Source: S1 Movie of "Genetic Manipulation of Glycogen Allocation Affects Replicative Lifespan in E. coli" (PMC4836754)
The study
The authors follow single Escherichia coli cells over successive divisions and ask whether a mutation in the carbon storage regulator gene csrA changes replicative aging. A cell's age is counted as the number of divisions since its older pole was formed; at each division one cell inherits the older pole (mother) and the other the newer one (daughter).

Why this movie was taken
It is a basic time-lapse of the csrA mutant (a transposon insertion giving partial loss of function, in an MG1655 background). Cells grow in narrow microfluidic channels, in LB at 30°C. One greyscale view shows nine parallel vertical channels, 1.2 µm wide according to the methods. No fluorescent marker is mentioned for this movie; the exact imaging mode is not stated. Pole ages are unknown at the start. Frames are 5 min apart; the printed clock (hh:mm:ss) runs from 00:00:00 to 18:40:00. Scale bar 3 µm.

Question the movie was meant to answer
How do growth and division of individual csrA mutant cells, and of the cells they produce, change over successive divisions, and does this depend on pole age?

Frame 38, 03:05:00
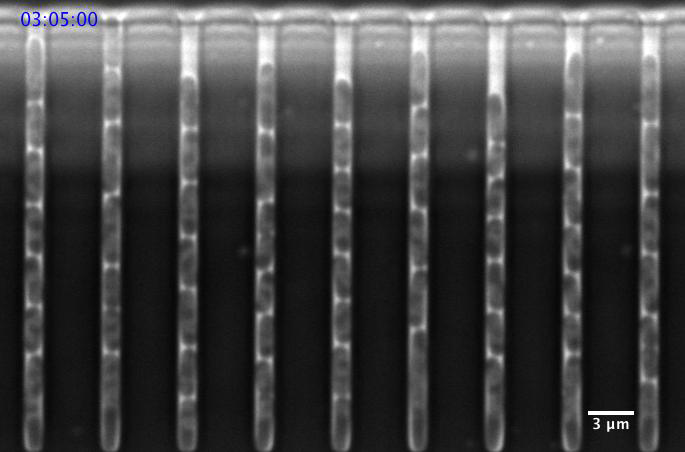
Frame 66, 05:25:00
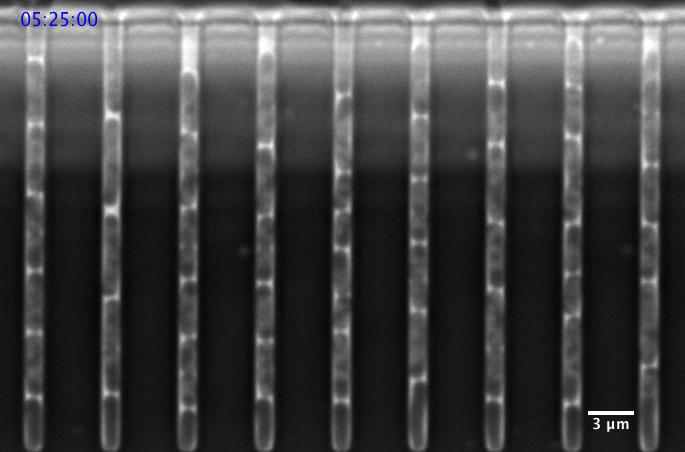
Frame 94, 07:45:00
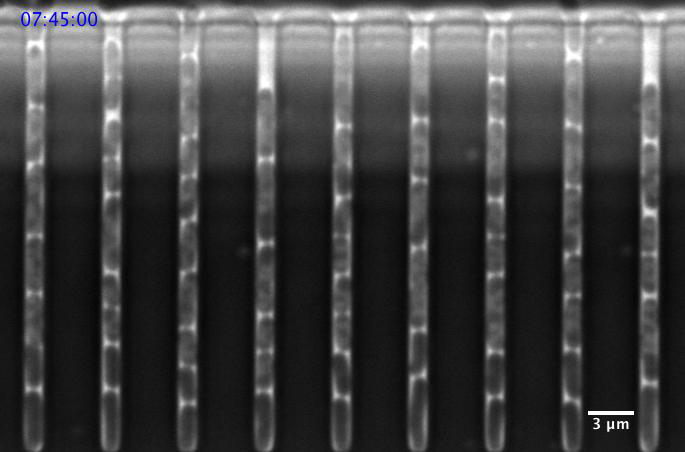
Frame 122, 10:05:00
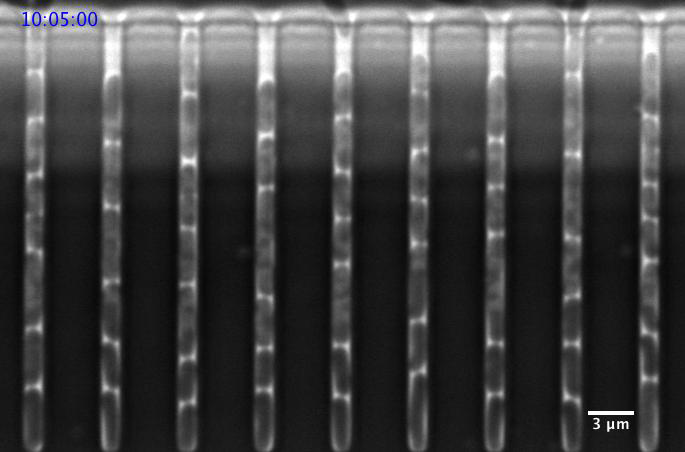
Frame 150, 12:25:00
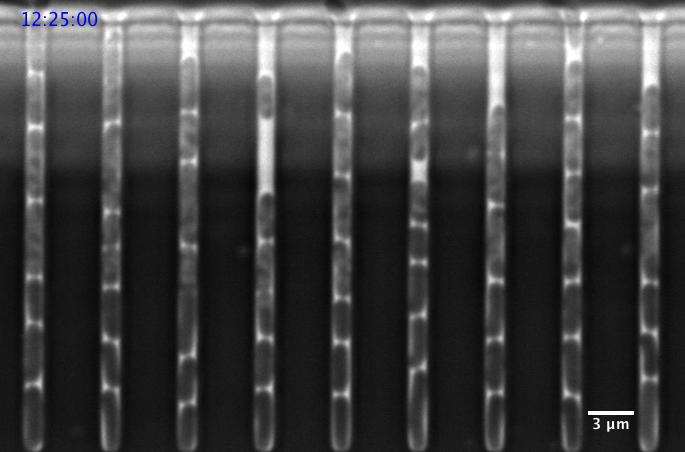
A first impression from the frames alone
Smooth polar domain grows over generations and is then partitioned into one non-growing sibling. Seen: inner poles become darker and smoother by 03:05. In the first channel the smooth part spreads from about 1 to 3 µm over three divisions, and cells smooth only in their inner half then divide into a smooth stalled inner cell and a grainy growing outer cell (ninth about 08:30, third about 12:35, first about 16:15). Known: CsrA represses glycogen synthesis. Inference: a bulky material, possibly glycogen, fills the old-pole side and excludes the chromosome, and division removes it from the outer line. Asymmetric inheritance would then renew one sibling at the cost of the other. The material is not identified in this movie.

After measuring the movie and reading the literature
Dark old end is cut off as stalled cell
In a csrA-mutant E. coli movie, the old end of the cell was already darker before the last division in 33 of 33 measurable cases, and that division left it as a stalled cell while its sister grew on, which the source paper reports and attributes to stored glycogen.

What cannot be tested here comes first: this movie has no label, no csrA ΔglgA movie was available, and glycogen and DNA were marked in different strains. Its pixels cannot name the material or prove what stops the cell.

What is seen is clear. The first reader described the inner end of the innermost growing csrA cell turning dark and smooth, lengthening, and being cut off as a stalled cell while the outer sister kept growing. All nine channels show cells arresting one above another. In 33 of 33 measurable last divisions the side about to stall was already darker than the other, and in 29 of 33 smoother, 10-30 minutes before the septum; at 95 septa later pushed outward the sides nearly matched. The darkening lasted at least 20 minutes in 26 of 34 events, less in seven, and failed my rule in one. In two of three lineages tried, the dark zone could be measured growing, for example from 1.3 to 2.9 µm.

Some measurements went the other way. A wider texture window found the inner part rougher, not smoother (10 of 33 smoother), so darkness is firmer than smoothness. Controls also lean dark on the inner side (64 of 95), though slightly, and the inner part is often quieter at ordinary divisions (98 of 124). I could not show that the septum falls exactly on the boundary, nor whether the zone stops growing before or after it darkens.

The best explanation is old-pole glycogen that displaces the chromosome and is then partitioned into one cell. In one S3 channel, GlgA-GFP starts at the inner pole and fills the cells that stop. In one S5 channel, the Hns-GFP nucleoid sits only in the outer part and is missing from arrested cells, apart from a bright spot in one. Wild type is not a clean negative: GlgA-GFP also gathers at the closed end, without the repeated staircase.

The source paper reports this as its main result: the text, Figs 1-4 and S5 Fig, which plots filling from the old pole. Deleting glgA, the reader's proposed refutation, restored lifespan. A 2025 paper extends the mechanism to cells leaving exponential growth. S3, S4 and S8 Figs and S1 Text were not opened.

Verdict: confirmed, correctly interpreted, and already in the source paper. Only an unlabelled early sign of the last division is left, and that is a readout, not a finding.

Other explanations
1) The zone first stops growing and darkens as a result. Not fully excluded: darkening precedes the last septum (by 20 min or more in 26 of 34), but that part is already quieter at the same stage and I did not resolve which comes first within the growing cell. About 0.1 as the order of events; it would still be compatible with glycogen, since ΔglgA rescues.
2) Optical, focus or channel-depth artefact. Against: many depths, nine channels, much weaker at 95 control septa, and matching label patterns in other strains. About 0.01.
3) Protein aggregate or GFP inclusion. Against: S1 is described without a fluorescent marker and ΔglgA rescues. GFP build-up could still colour S3 and S4, where closed-end signal rises in wild type too. About 0.04.
4) Starvation at the closed end. Against: wild-type and csrA ΔglgA bottom cells keep dividing according to the paper, and arrest climbs one cell at a time. About 0.02.

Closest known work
PMC4836754 (opened): the source and nearest; same build-up, chromosome exclusion and unequal partition, with labels and ΔglgA; left over is only the unlabelled darkness measured ahead of the last division. PMC12706056 (passages opened): E. coli leaving exponential phase; old-pole glycogen grows over divisions in a mother machine, offsets the nucleoid and makes division asymmetric; cites Boehm 2016; differs in growth phase and strain, and the passages I read do not centre on terminal arrest. PMC6147132 (passages opened): minC minicells carry off old-pole protein aggregates; same disposal idea, different material. PMC3636022 (not opened, listing only): aggregates placed at poles by nucleoid crowding.

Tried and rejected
Wide texture window: opposite sign, inner smoother in 10 of 33. Automatic boundary position: no better than controls. Channel 3 dark-zone length: unstable. Green intensities in S3 and S4 are not comparable (background rises, display scaling unknown), and closed-end values in S4 were not lower than in S3, so my earlier statement that wild type is weaker is withdrawn as a measurement; it is the paper's statement.

